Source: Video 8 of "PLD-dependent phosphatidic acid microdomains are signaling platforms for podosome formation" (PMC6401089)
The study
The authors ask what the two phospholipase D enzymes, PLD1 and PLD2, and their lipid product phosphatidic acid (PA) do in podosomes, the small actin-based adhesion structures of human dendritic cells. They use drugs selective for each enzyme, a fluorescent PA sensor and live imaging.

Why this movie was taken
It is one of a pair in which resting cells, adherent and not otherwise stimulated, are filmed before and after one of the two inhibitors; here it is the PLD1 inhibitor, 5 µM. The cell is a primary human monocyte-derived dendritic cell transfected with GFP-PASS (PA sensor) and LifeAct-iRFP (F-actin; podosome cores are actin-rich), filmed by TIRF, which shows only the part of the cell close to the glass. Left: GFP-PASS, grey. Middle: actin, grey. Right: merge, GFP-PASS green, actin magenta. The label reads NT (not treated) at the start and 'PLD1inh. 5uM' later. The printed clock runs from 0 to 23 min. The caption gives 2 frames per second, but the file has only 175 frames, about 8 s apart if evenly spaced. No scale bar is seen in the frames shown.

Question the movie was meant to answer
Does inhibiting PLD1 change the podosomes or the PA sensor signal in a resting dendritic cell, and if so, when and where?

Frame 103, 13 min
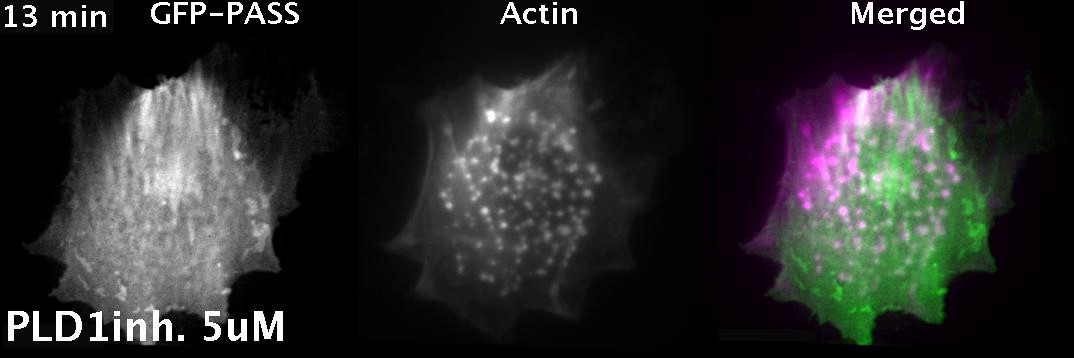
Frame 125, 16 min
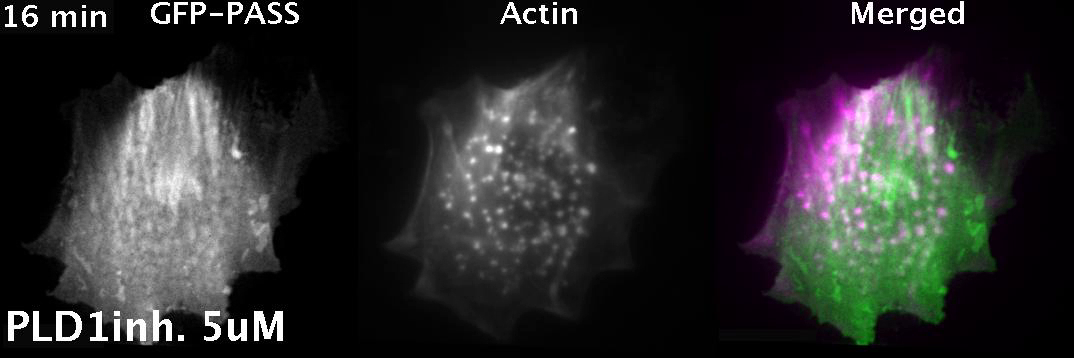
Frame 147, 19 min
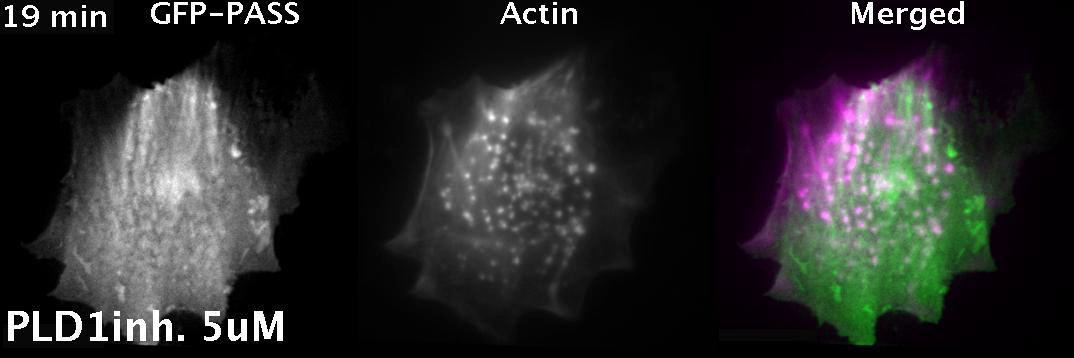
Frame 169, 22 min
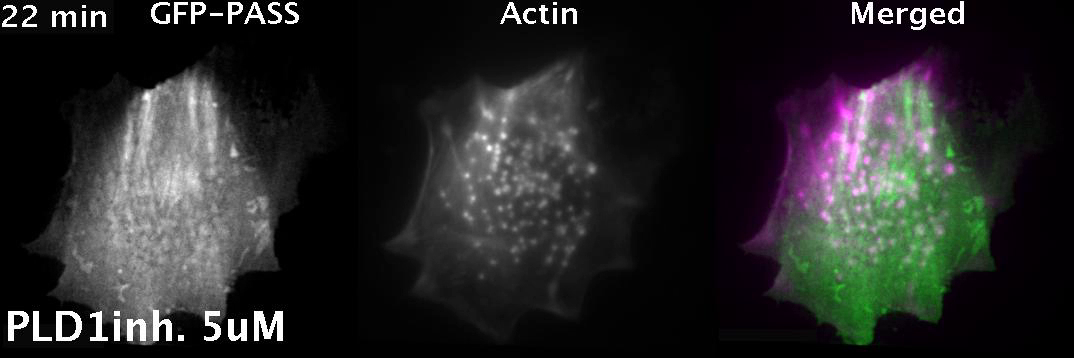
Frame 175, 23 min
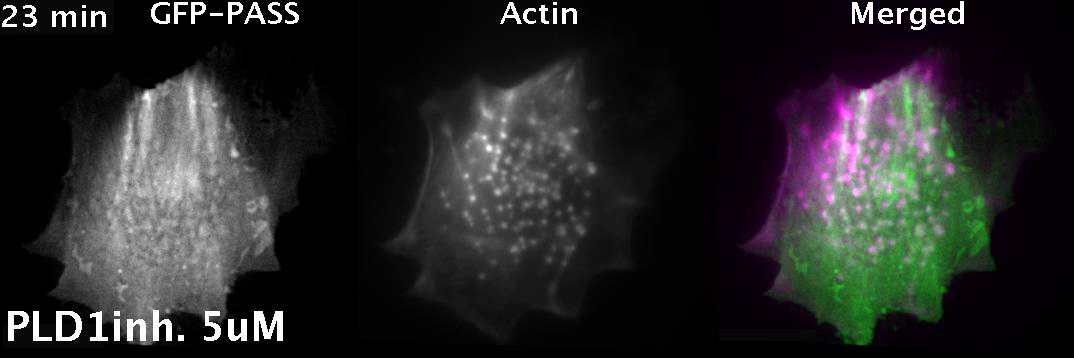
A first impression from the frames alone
Delayed, one-sided emptying of the podosome cluster under PLD1 inhibition while the centre is spared. Seen: the cell keeps about 110 cores until 13 min. The outer zone opposite the concave edge then falls from about 15 cores to 11 at 19 min and 7 at 22 min, while the centre keeps about 40. The ventral membrane there keeps its GFP-PASS coat and the margin does not retract, so the membrane has probably not lifted away. Known: dendritic-cell podosomes turn over within minutes, so a lag of about 4 min followed by gradual loss fits failed replacement of cores better than active dissolution. Inference: outer cores may depend more on PLD1-derived PA, or be less well held by actomyosin links because they have fewer neighbours. The cell was already losing a few cores before the drug (about 119 to 111), and there is no vehicle control, so spontaneous cluster drift remains possible.

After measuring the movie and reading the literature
Podosome cluster thins on one edge, cause open
In one dendritic cell given a PLD1 inhibitor, the adhesion dots at one edge of their cluster slowly disappeared while the middle kept its own, but one untreated cell in the same paper did nearly the same for a while, so the drug is not shown to be the cause.

The first reader saw correctly. In this one dendritic cell the podosomes nearest the margin opposite the concave edge thin out late after the PLD1 inhibitor, while the middle of the cluster does not. That zone averages 14-15 tracked cores until about 16 min and 8.8 in the last 4 min; the centre stays at 44-46. The worst-hit side keeps about 40% of its outer cores over 9 min, against about 80% in the same cell before drug. Cores fade where they stand, and the PA sensor stays on the membrane there, so lifting is not seen.

The cause is untested. There is no vehicle movie, no washout and no knockdown. What comparisons exist point both ways. Against a drug effect, one cell of the butanol control, still untreated, loses one side of its cluster to a similar degree in its first 10 min (minimum 0.35-0.44, median about 0.75, centre mostly kept), and this is not stage drift; it then shrinks further in inactive t-butanol. But the same cell's later untreated windows show little net loss (medians 0.91 and 1.07), and the other pre-drug sequences are mostly stable. For a drug effect, the second PLD1-inhibitor cell loses its rim, 168 to 104 cores, with the centre nearly kept. Its loss is all round and immediate, its outer cores also move inward, and its focus was disturbed at addition. So delayed one-sided loss repeats in 0 of 1, rim loss in 1 of 1.

Whether replacement fails or death speeds up cannot be decided. Cores present at 13.5 min survive equally well in the zone and the centre (6 of 14 and 21 of 46), and the zone has about half the centre's birth rate, which favours poor replacement; yet compared with before drug the larger change is in deaths (9 to 14) rather than births (8 to 6). None of these differences is significant.

Clusters in untreated human dendritic cells are known to shift by edge dissolution without cores moving (PMC5062568). Ordinary remodelling is therefore the best account, about 55%, with PLD1-related trimming about 28%. 

The paper says PLD1 inhibition did not affect podosome maintenance, citing this movie. Its score, percent of cells with podosomes, cannot see partial loss; Figs 2c and S8g nonetheless print the thinner clusters. What remains is a test: count cores by distance from the edge in several vehicle- and inhibitor-treated cells.

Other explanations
(1) PLD1 inhibitor (on or off target) trims outer cores: about 28%. For: Video 3, 90->200, cap median 0.38-0.45, all 168->104, centre 45->39 or 39->36, then steady at one threshold (104->109) and slightly falling at the other (96->86); its own pre-drug window is 0.79-0.95. Against: 2 cells differing in geometry and delay; Video 3 has frame jumps at 83-89 and steadily falling sharpness; fixed threshold 6 shows no rim loss (0.72/1.04/1.17), though that threshold picks up background specks; paper's fixed-cell score is unchanged.
(2) Mechanical/focus disturbance, phototoxicity: about 15%. For: disturbance at addition in both PLD1 movies; t-butanol cell also shrinks. Against: focus had recovered by frame 103.
(3) Membrane lift/TIRF: about 2%; GFP-PASS kept.
Failed replacement against faster death: undecided. For failed replacement: equal survival in low zone and centre, and half the centre's birth rate (6/110 against 43/415 core-min, p=0.16), though the birth rate was already low before drug (8/118 against 42/401). For faster death: within the low zone the larger change is in deaths (p=0.30); in Video 3 outer-zone deaths rise 0.37->0.54-0.58 with births 0.37-0.48, although one pre-drug window already had 0.41.

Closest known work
Nearest: PMC5062568 (opened at passages): in untreated human dendritic cells, clusters move by formation at the front and dissolution at the rear without individual cores moving. Same: edge cores dissolve in place. Left as new: net thinning of one edge, with no new front, in 1 cell under PLD1 inhibitor, cause unproven.
PMC4179490 (opened at passages): mouse dendritic actin cores last 196 +/- 23 s; no PLD, no edge effect in passages read.
PMC3557251 (opened at passages): PLD1-null mouse macrophages have altered actin, size and podosomes; fixed cells, no position in the cluster in passages read.
PMC6401089 (source, opened): same cell, reported as no effect.
PMC10202956, PMC5802837, PMC3998073, PMC1885947: abstract openings only.

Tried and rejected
Apparent loss in untreated Video 5 (75->42) came from dimming; brightness-relative counts are 56->58. Registration in a check could have been pinned by burnt-in text; repeated without text for Videos 2 and 3, unchanged; not repeated for Videos 4, 5, 7, and Video 5 and 7 shifts of 5-9 px make their cap values unreliable. Threshold 6 in Video 3 rejected as background. Frames 71-90 of Video 8 rejected for defocus. Inward migration of cores rejected for Video 8 but not for Video 3, where outer cores move inward about 0.8-1.6 px/min (0.4-0.7 before drug). Positive control: PLD2 inhibitor in Video 7, median 0.13-0.22, centre 37->21, all 116->45. My first draft called the interpretation 'not supported' and the result 'already known'; both were too firm given the counts above.

